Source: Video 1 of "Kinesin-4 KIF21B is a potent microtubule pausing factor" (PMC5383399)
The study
The authors purify the human kinesin KIF21B and shortened versions of it, add them to microtubules growing from purified tubulin on glass, and test how the motor moves and what it does to microtubule ends. They also express it in cultured cells.

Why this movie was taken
It is an example from the cell-free assay with the full-length motor, filmed at a low dose to follow what happens when motors reach a microtubule end. There are no cells. Microtubules grow from stabilised (GMPCPP) seeds fixed to the coverslip. The mix holds 15 µM tubulin, 0.5 µM Rhodamine-tubulin, 20 nM mCherry-EB3 (a protein that binds growing microtubule ends) and 0.5 nM full-length KIF21B-GFP. Green is KIF21B-GFP; red is Rhodamine-tubulin together with mCherry-EB3 (colours inferred from the paper's figures). Seeds also carry Rhodamine. Single panel, TIRF microscopy, 30°C, 200 frames, 1.2 s apart, clock 0 to 238.8 s. Scale bar 2 µm.

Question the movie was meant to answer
Where does KIF21B go on the microtubule, and does the microtubule's length change, and how, when the motor is at its end?

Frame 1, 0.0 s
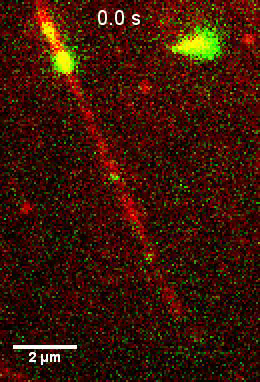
This is a minimal system with no cells: a stabilised seed templates a dynamic microtubule, which lengthens as GTP-tubulin adds to its ends. Hydrolysis behind the tip leaves a strained GDP lattice, so loss of the protective GTP cap normally triggers catastrophe and rapid shortening. EB3 recognises the recently added region near a growing end, and in other assays it speeds growth and promotes catastrophe. Kinesin-4 motors generally use ATP to walk toward the plus end. At 0.5 nM, few KIF21B molecules should land at once, so the experiment can ask what a small number do on reaching the tip.

Here a microtubule already extends about 8.5 µm beyond a brighter, Rhodamine-rich segment that is probably the seed. This long extension is probably the plus-end side, though polarity is not yet shown. Its far end carries slightly stronger EB3/tubulin signal, consistent with growth, but EB3 and tubulin share a channel and one frame cannot establish growth. Two faint KIF21B spots lie on the lattice, possibly motors in transit; none is clear at the far tip. Much more KIF21B sits on the seed, in a pool at its boundary with the extension and a second cluster about 1 µm farther back, and in a separate patch off this microtubule, perhaps as clusters, or, for the patch, on another filament. In other work the KIF21B tail prefers GMPCPP and GTP-like lattice over GDP lattice [PMC13484071], which could favour binding to the seed.

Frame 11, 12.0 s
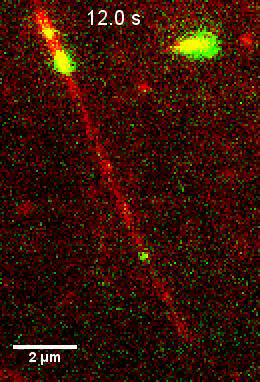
One KIF21B spot walks processively toward the microtubule's far end, while that end keeps growing without a clear motor on it. The upper of the two faint spots covers about 2 µm in the first 8 s, or about 0.25 µm/s. This steady one-way travel fits ATP-driven stepping rather than diffusion and, because kinesin-4 motors generally head for plus ends, supports the plus-end assignment. The second spot hardly moves, so only one of the pair was in transit; the other is probably paused, inactive or stuck. By 12 s the walker has reached it and one brighter spot remains. The two may overlap there, or the stationary motor may have detached or bleached.

The tip, often marked by stronger EB3/tubulin signal, advances roughly 0.8 µm (about 4 µm/min), consistent with EB3-supported assembly. This gives a baseline for growth before a motor arrives. The walker moves several times faster than the tip grows, so it could catch the tip if it continues.

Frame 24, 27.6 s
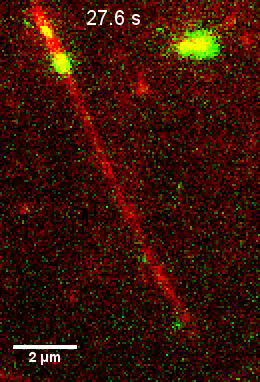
The walker has met the slower KIF21B, passed it and reached the tip region, while the microtubule's growth has stalled. For about 5 s the two motors are indistinguishable at one spot. By 19.2 s they are about 0.5 µm apart, and the leader then runs on at roughly 0.25 µm/s, its earlier speed. The motor left behind flickers but persists, so the single spot at 12 s was overlap, not detachment or bleaching. The walker may have been briefly blocked, or may have paused before stepping to a free protofilament.

The end gains only about 0.2 µm between 12 and 22 s, and its EB3 enrichment then disappears. By 26–28 s most of the lattice signal ends about 0.6 µm farther back, where KIF21B arrives and a weak EB3/tubulin enrichment is forming, while thin, faint polymer continues beyond it. The bulk of the end may have retracted briefly, or the tip may have become tapered or split, with lagging protofilaments now being filled in.

The slowing begins before the walker arrives, so this motor cannot be credited with it. It is probably local, because beside the off-axis KIF21B patch an EB3-rich spot moves outward by about 1 µm in the same time, near this microtubule's early growth rate. That places the patch on a neighbouring filament and shows that growth is still possible.

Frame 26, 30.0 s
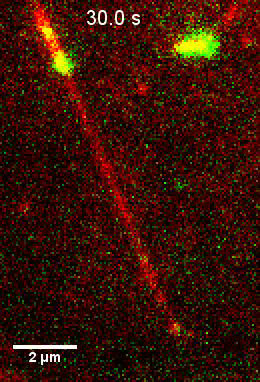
KIF21B has slowed sharply at the growing-end region and stays bound, while EB3 signal rebuilds beside it. The motor that had been running at about 0.25 µm/s advances only about 0.1 µm in 2.4 s, little more than the localisation error, yet it does not let go. It sits at the front of the strengthening EB3/tubulin signal, so it has probably reached the end of the intact tube. Faint tubulin/EB3 signal continues a few tenths of a µm past it at an angle, probably a thin, flexible or tapered remnant of the old tip. In a second recording from this assay, a microtubule likewise continues and bends beyond a KIF21B left behind on the lattice, so a motor can lie behind the extreme tip. The other KIF21B stays about 2 µm behind on the lattice.

The distal microtubule swings sideways by a few tenths of a µm, as expected for a filament anchored only at its seed; this probably explains why the motor looked beside the lattice at 27.6 s. The returning EB3 suggests that new GTP-like lattice is forming at the motor-bearing end. With growth already stalled before arrival, the motor could be helping or hindering this recovery, and 2.4 s cannot show which.

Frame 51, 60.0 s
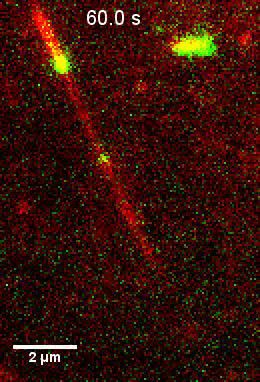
KIF21B stays at the microtubule end for about 24 s while growth resumes and then nearly stops, and the end undergoes catastrophe. From 30 to about 36 s the motor-bearing, EB3-enriched end advances at roughly 3–4 µm/min, and the thin polymer beside it disappears. From 36 to 51.6 s it gains only about 0.2 µm (near 1 µm/min) with the motor flickering at its tip. EB3/tubulin signal stays at least as strong as during the early growth, so here slow elongation does not come with a lost EB3 cap; KIF21B may be limiting addition while GTP-like lattice persists.

The motor is last clear at 51.6 s. EB3 still marks the tip at 52.8 s, without visible motor, and is gone by 54 s. By 60 s nearly 3 µm of polymer has been lost at about 0.3 µm/s, as expected for an uncapped GDP lattice. The motor therefore probably let go or bleached just before catastrophe, but cause and coincidence remain unseparated.

The lagging KIF21B vanished by about 32 s, by detachment or bleaching. On the seed, the rear KIF21B cluster walks about 1 µm to the boundary between about 44 and 51 s and merges with the pool there. A bright motor then emerges from this pool by 55.2 s and runs at about 0.46 µm/s toward the retreating end.

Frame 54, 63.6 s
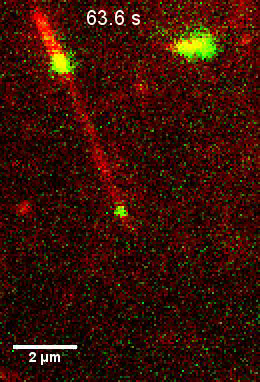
The uncapped microtubule keeps depolymerising while a second KIF21B walks toward its retreating end, so motor and tip converge. The motor covers about 1.7 µm in 3.6 s, roughly 0.48 µm/s. That is about twice the first walker's speed and similar to this motor's earlier pace, so the difference may lie between individual motors or in the obstacles they meet. Its processive run shows that the remaining lattice is still usable track.

The microtubule loses about another 1 µm, near 0.3 µm/s, with no EB3/tubulin-enriched tip. This shortening proceeds with no visible motor at the end, as expected for a GDP lattice whose cap is lost, so the motor is not needed there to sustain it.

Their opposing movements cut the gap from about 3.5 to 0.7 µm. Only a faint stub of tubulin/EB3 signal remains beyond KIF21B. Neither rescue nor clear slowing has occurred yet; the coming encounter tests whether the motor stabilises a shrinking end or is lost with it.

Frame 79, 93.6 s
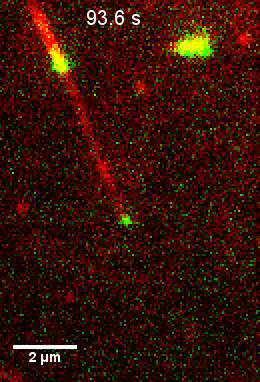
KIF21B has met the shrinking end, and the microtubule has switched from rapid depolymerisation to a sustained pause. The motor covers its last 0.4 µm at full speed and stops by 64.8 s, and the faint stub ahead of it is gone by about 66 s, so motor and end converge and halt together. For the rest of the interval the end stays within about 0.1 µm along its axis. At the earlier rates it would have lost all of the roughly 5 µm beyond the seed, or regained about 1.7 µm.

The motor remains bound without walking off. Near 79 s it swings sideways with the filament end and returns, which argues that it is held by the microtubule rather than stuck to the glass. EB3/tubulin signal shows no clear tip enrichment, consistent with little net assembly. This walker is about twice as bright as the first one, so it may carry two motors instead of one.

Beside the off-axis KIF21B patch, a neighbouring filament about 2 µm long is lost from view between 72 and 74.4 s. Catastrophe there would fit, although bending out of the TIRF layer is possible; nothing comparable happens to the end that carries KIF21B.

KIF21B probably restrains both subunit loss and addition, perhaps by holding terminal protofilaments. The coincidence is strong, but a stable lattice patch could have halted shortening independently.

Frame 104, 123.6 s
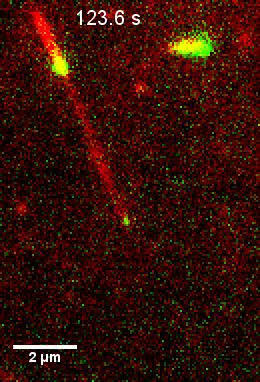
The microtubule remains paused with KIF21B bound at its end, extending the arrest to about 57 s. Over these 30 s the end moves by no more than about 0.1 µm along its axis. Renewed growth at the early rate would have added about 2 µm, while continued depolymerisation would have removed the whole 5 µm extension. No EB3/tubulin-enriched tip returns, so a normal growing cap has probably not re-formed. This strengthens the link between a long-lived motor and a static end, although a stable lattice patch remains possible.

KIF21B is bright until 114 s, then falls to about half or less within roughly 2 s and stays there, with its position unchanged. One of two motors may have left, or one fluorophore of a dimer may have bleached. Either way, the end holds while little motor signal remains, suggesting that very few molecules may suffice.

Between 96 and 101 s another, fainter KIF21B leaves the seed side and runs about 3 µm along the paused lattice at nearly 0.6 µm/s, the fastest run so far. It is lost from view about 1.6 µm short of the end, by detachment or bleaching, so not every motor that sets out reaches the tip.

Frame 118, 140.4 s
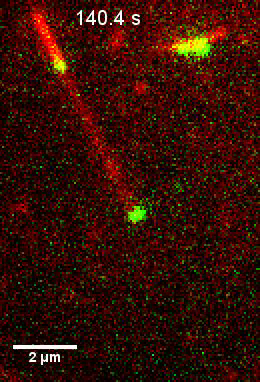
A much brighter KIF21B spot, the third to reach this microtubule's end region, walks the length of the paused lattice and joins the end, replenishing the motor there while the arrest reaches about 74 s. It leaves the seed-boundary pool at about 125–126 s, and that pool loses roughly a third of its signal at the same moment, so the spot almost certainly came from it. Being at least three times as bright as the first walker, it is probably a small cluster of motors travelling together. It moves steadily at about 0.3 µm/s, showing that the paused lattice remains good track.

The weak motor persists at the end until at least 138 s, so the end has not been tested without motor. At 140.4 s one brighter spot marks the end, probably both together. The end swings sideways by about 0.35 µm with the motor, but the extension stays near 5.2 µm.

Meanwhile the neighbouring filament grows out of the off-axis KIF21B patch, its tubulin/EB3 signal reaching almost 1 µm beyond it at about 3 µm/min. The mix therefore still supports assembly, making the pause more likely local to this end.

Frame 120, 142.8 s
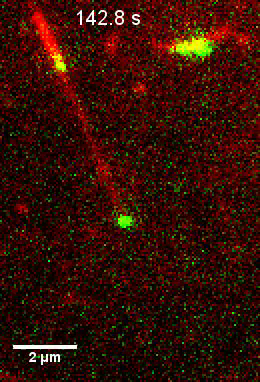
The paused microtubule holds its length with KIF21B still bound at its end, about 76 s into the arrest. The end and its motor swing sideways together by about 0.4 µm, mostly within 1.2 s, while the extension beyond the seed boundary stays near 5.3 µm. This is thermal bending of a filament anchored at its seed, not a step, growth or shortening. The motor signal remains one bright spot through the swing, so the newly arrived KIF21B has probably stopped there instead of walking off. How many molecules share the end cannot be resolved, and 2.4 s is too short to show whether the extra motor changes the end's behaviour.

Beside the off-axis KIF21B patch, the neighbouring filament's EB3/tubulin-marked end gains about 0.1 µm, continuing its earlier growth of about 3 µm/min, so assembly carries on nearby while this end stays static.

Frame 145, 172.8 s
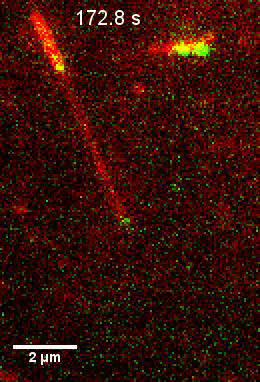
The paused microtubule outlasts the loss of most of the motor signal at its end, extending the arrest to about 106 s. KIF21B stays bright there until 157.2 s, then drops within one frame, at 158.4 s, to the weak, flickering level seen before the cluster arrived, at the same position. A single drop of that size is hard to explain by bleaching several fluorophores, so the added KIF21B probably detached as a unit, leaving one or very few visible molecules. The extension remains about 5.2 µm, when early-rate growth over these 30 s would have added about 2 µm.

The end was static before, during and after the extra motor's stay, so one or a few molecules may be enough to hold it. Because faint KIF21B remains and bleached motors could still be bound, this is not yet a motor-free test, and a stable lattice patch is still possible.

The neighbouring filament reaches about 1.3 µm beyond the off-axis patch by 147.6 s and is gone by 150 s, a loss of about 0.5 µm/s that fits catastrophe. From about 167 s an EB3/tubulin-marked end grows out again from the patch at 3–4 µm/min. This normal dynamic instability close by contrasts with the static, KIF21B-bearing end.

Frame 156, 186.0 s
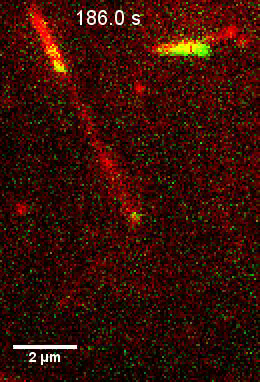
The microtubule remains paused with a weak KIF21B signal at its end, taking the arrest to about 120 s. The extension is still about 5.2 µm, while the end and motor swing sideways together by about 0.3 µm, as expected for thermal bending. The motor signal flickers but persists, so the end has still not been seen without motor.

The neighbouring filament keeps regrowing. From the off-axis KIF21B patch, its tubulin/EB3-marked end advances about 0.6–0.7 µm in 13 s, or roughly 3 µm/min, close to this microtubule's early rate. It moves outward fairly steadily behind an enriched, probably EB3-rich, tip with no clear KIF21B on it, as expected for an unhindered growing end.

The mix evidently still supports growth, so tubulin depletion is unlikely to explain the pause. The cause is probably local: KIF21B at the end, or a stable lattice patch there.

On the seed, a KIF21B signal moves toward the boundary from about 180 s, so motors still walk in from behind the pool.

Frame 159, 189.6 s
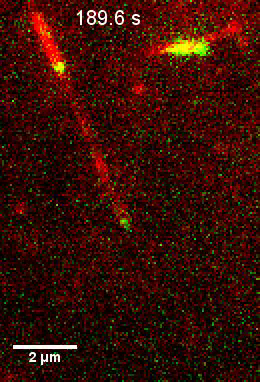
The paused microtubule keeps its length with KIF21B still at its end, about 121 s into the arrest. The extension measures about 5.2–5.3 µm while the end and motor swing sideways together by roughly 0.35 µm, again consistent with thermal bending. The motor signal becomes faint and diffuse at 188.4 s, then compact again at 189.6 s, so this looks like blur or flicker during the swing, not loss of the motor.

Along the seed, KIF21B signal initially stretched over about 0.7 µm gathers into one compact spot at the seed boundary by 188.4 s. Its trailing edge advances at roughly 0.25 µm/s, within the range of the earlier walkers, so a motor has probably walked along the seed and joined others at the boundary; detachment of the rear motor would also fit. Nothing leaves toward the paused end yet.

The neighbouring filament's EB3/tubulin-enriched tip gains only about 0.1–0.2 µm, too little to separate growth from localisation error, but compatible with its earlier rate.

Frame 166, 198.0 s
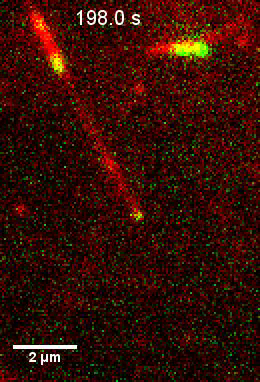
The paused microtubule still neither grows nor shortens, with weak KIF21B at its end about 130 s into the arrest. The end and motor swing together sideways by about 0.4 µm, thermal bending again, while the extension stays near 5.2 µm. Early-rate growth would have added over 0.5 µm, and depolymerisation at the earlier rate would have removed about 2.5 µm. Tubulin/EB3 signal overlaps the motor in the last two frames, but with no gain in length this is not evidence of a renewed growing cap.

At the seed boundary, KIF21B spreads from a compact spot to about 0.6 µm along the seed by 198 s. Fainter signal farther up the seed preceded this, so another motor has probably walked in to join those there; none leaves toward the paused end.

The neighbouring filament's tip moves outward perhaps 0.3 µm until 194.4 s, then loses its enriched EB3/tubulin signal. Its cap may be shrinking, or the tip may have left the TIRF layer; shortening is not yet clear.

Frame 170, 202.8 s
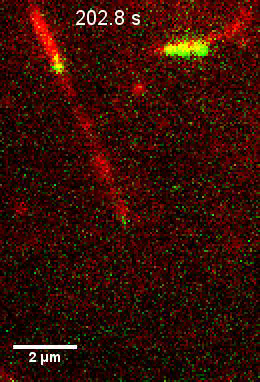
The paused microtubule still neither grows nor shortens, now about 136 s into the arrest. Its end bends sideways by roughly 0.4 µm, mostly in the last 1.2 s, while the extension stays near 5.2 µm. The KIF21B signal there weakens but moves with the end, and at 202.8 s it is barely above background. It could be one flickering or bleaching molecule, or a motor about to leave, so the end may soon be tested without visible motor.

KIF21B stretched along the seed has regathered into a compact spot at the boundary by 199.2 s. This again fits a motor walking in and stopping there, or the rear motor detaching; none leaves toward the paused end.

A KIF21B spot appears beside the off-axis patch at 201.6 s, probably a new motor landing on that neighbouring seed. The neighbouring filament is still extended and curved, now reaching at least 1.9 µm beyond the patch, close to the edge of the field. Its loss of tip signal by 198 s was therefore probably bending out of the TIRF layer, not shortening.

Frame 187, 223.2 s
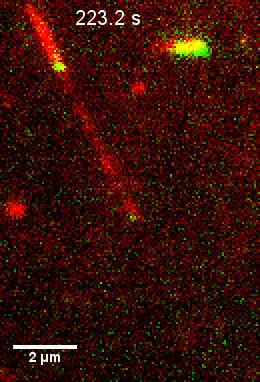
The microtubule stays paused with KIF21B at its end, now about 157 s into the arrest. The extension remains near 5.3 µm, although early-rate growth would have added about 1.4 µm over these 20 s, and the end and motor swing together by about 0.3 µm. The barely visible motor signal at 202.8 s did not herald departure: it is clear again from 204 s, fades at 213.6 s and returns by 216 s. This fits a flickering or moving fluorophore, so a motor-free end remains untested. KIF21B stays at the seed boundary, and no walker leaves toward the paused end.

The neighbouring filament's extension, at least 1.9 µm, is intact at 207.6 s, reduced to a distal fragment of signal at 208.8 s and gone by 210 s. So fast a loss, near 0.8 µm/s or more, fits catastrophe, perhaps with breakage near the seed. Nothing protrudes from that seed for the rest of the interval; the faint spot about 1 µm away is an immobile speck present since the first frame. A neighbouring end has thus collapsed while the KIF21B-bearing end holds.

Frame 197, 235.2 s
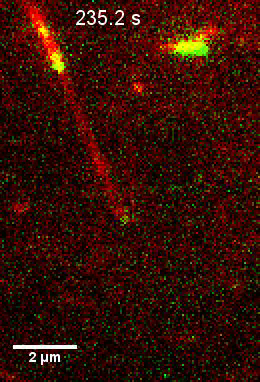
The microtubule remains paused with weak KIF21B at its end, about 169 s into the arrest. The extension stays near 5.25 µm as end and motor swing sideways by about 0.3 µm, although early-rate growth would have added 0.8 µm. The motor signal persists, so a motor-free end is still untested.

New KIF21B is delivered along the seed. A motor first seen about 1.3 µm behind the seed boundary at 225.6 s walks toward it at roughly 0.2 µm/s and merges with the brightening spot there by 232.8 s; another is on the seed by 235.2 s. This directly supports motors walking in and stopping at the boundary, possibly at a lattice discontinuity or behind stalled motors. None continues toward the paused end.

On the neighbouring filament, tubulin/EB3 signal re-emerges beside the patch from about 225 s and extends at about 3 µm/min, reaching roughly 0.8 µm. Starting from the seed, this is regrowth after catastrophe, and it shows that the mix still supports assembly while this end stays static.

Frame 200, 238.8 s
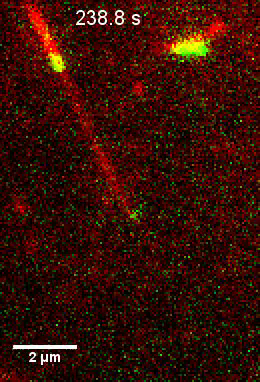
KIF21B still sits at the end of the paused microtubule as the recording finishes, about 170 s into the arrest. End and motor swing sideways together by about 0.35 µm, while the extension holds its length within measurement error. The motor-free end was therefore never tested.

The KIF21B seen farther back on the seed at 235.2 s is no longer separate by 238.8 s, and the boundary spot extends slightly up the seed. It has probably walked in to join those motors, though detachment or bleaching would also fit. The neighbouring filament's tip gains about 0.2 µm and becomes enriched in EB3/tubulin signal, supporting regrowth from a capped end.

Overall, KIF21B walks to the presumed plus end and stays there. The first arrival coincided with slow growth that ended in catastrophe; the second, with an end to shortening and a lasting pause. One microtubule cannot exclude a stable lattice patch, but growth nearby argues that the pause is local, probably due to very few motors.

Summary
Purified tubulin assembles a dynamic microtubule from a stabilised seed, EB3 marks its growing end, and KIF21B walks along it, presumably using ATP, toward the presumed plus end.

From 0 to 12 s the end grew at about 4 µm/min, while one motor walked at about 0.25 µm/s. Growth slowed, and by 24–28 s the EB3-rich end had been lost and was re-forming about 0.6 µm farther back as the motor arrived. The motor stayed about 24 s. Growth resumed at 3–4 µm/min until 36 s, then nearly stopped although EB3 stayed strong. The motor was last clear at 51.6 s, EB3 at 52.8 s, and the end then shrank at about 0.3 µm/s.

A second, brighter KIF21B left the seed-boundary pool by 55.2 s, ran at about 0.46 µm/s and met the retreating end at about 65 s. Shortening stopped, and the extension stayed near 5.2–5.3 µm until 238.8 s, about 170 s, with motor signal flickering at the end. A bright KIF21B cluster joined by 140.4 s and was lost in one frame at 158.4 s; length did not change. A neighbouring filament meanwhile repeatedly grew at about 3 µm/min (127–147, 167–200 and 225–238.8 s) and was abruptly lost from view (by 150 and 210 s).

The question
The movie answers localisation clearly. KIF21B walks along the lattice toward the presumed plus end and stays there (126–142.8 s, and 198.0 and 238.8 s), although one faint runner was lost midway (96–101 s). It also accumulates on the seed, mainly at its boundary.

It answers the length effect only partly. Motor arrival at the shrinking end coincided with a switch to a stable pause (60.0–66 s), and length then hardly changed with KIF21B at the end (142.8, 198.0 and 238.8 s), while a neighbouring end kept growing and collapsing. The first arrival is weaker evidence, because growth slowed beforehand, briefly recovered with the motor present, and ended in catastrophe.

KIF21B therefore probably restrains both growth and shortening. Later work describes the same pattern in vitro: single motors cause transient pauses followed by catastrophe, accumulated ones prolonged pauses [PMC7817182]. In this movie alone, one microtubule, no control without motor and no clearly motor-free end leave causality unproven.

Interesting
1. Growth and EB3 come apart. With the first motor the end barely grew from 36 to 51.6 s yet stayed EB3-rich; the later pause had no clear EB3 enrichment. KIF21B may hold a GTP-like end in one case and bare terminal protofilaments in the other. The difference is fairly certain; the mechanism is a guess, and a stable lattice patch is an alternative for the long pause. Separate EB3 and tubulin colours, then tubulin washout or removal of motor from paused ends, would test this.

2. Very few motors may suffice. The pause survived a drop to about half signal (115–116 s) and the single-frame loss of the cluster (158.4 s), leaving signal close to that of the first, faint walker. Confidence is moderate, because bleached motors could remain bound. Step-photobleaching calibration and a second, more photostable label would count the motors; comparing lengths after true detachment would test need.

3. Motors gather at the seed boundary and can leave together. Walkers joined this pool (44–51 and 225–232.8 s), and a bright cluster left it at about 126 s as it lost a third of its signal. The KIF21B tail prefers GMPCPP and GTP-like lattice [PMC13484071], so motors may be reluctant to step onto GDP lattice; a lattice defect or crowding are alternatives. Accumulation is certain, its cause unproven. Compare full-length and tail-deleted motors at GMPCPP–GDP and GMPCPP–GMPCPP junctions at single-molecule density.

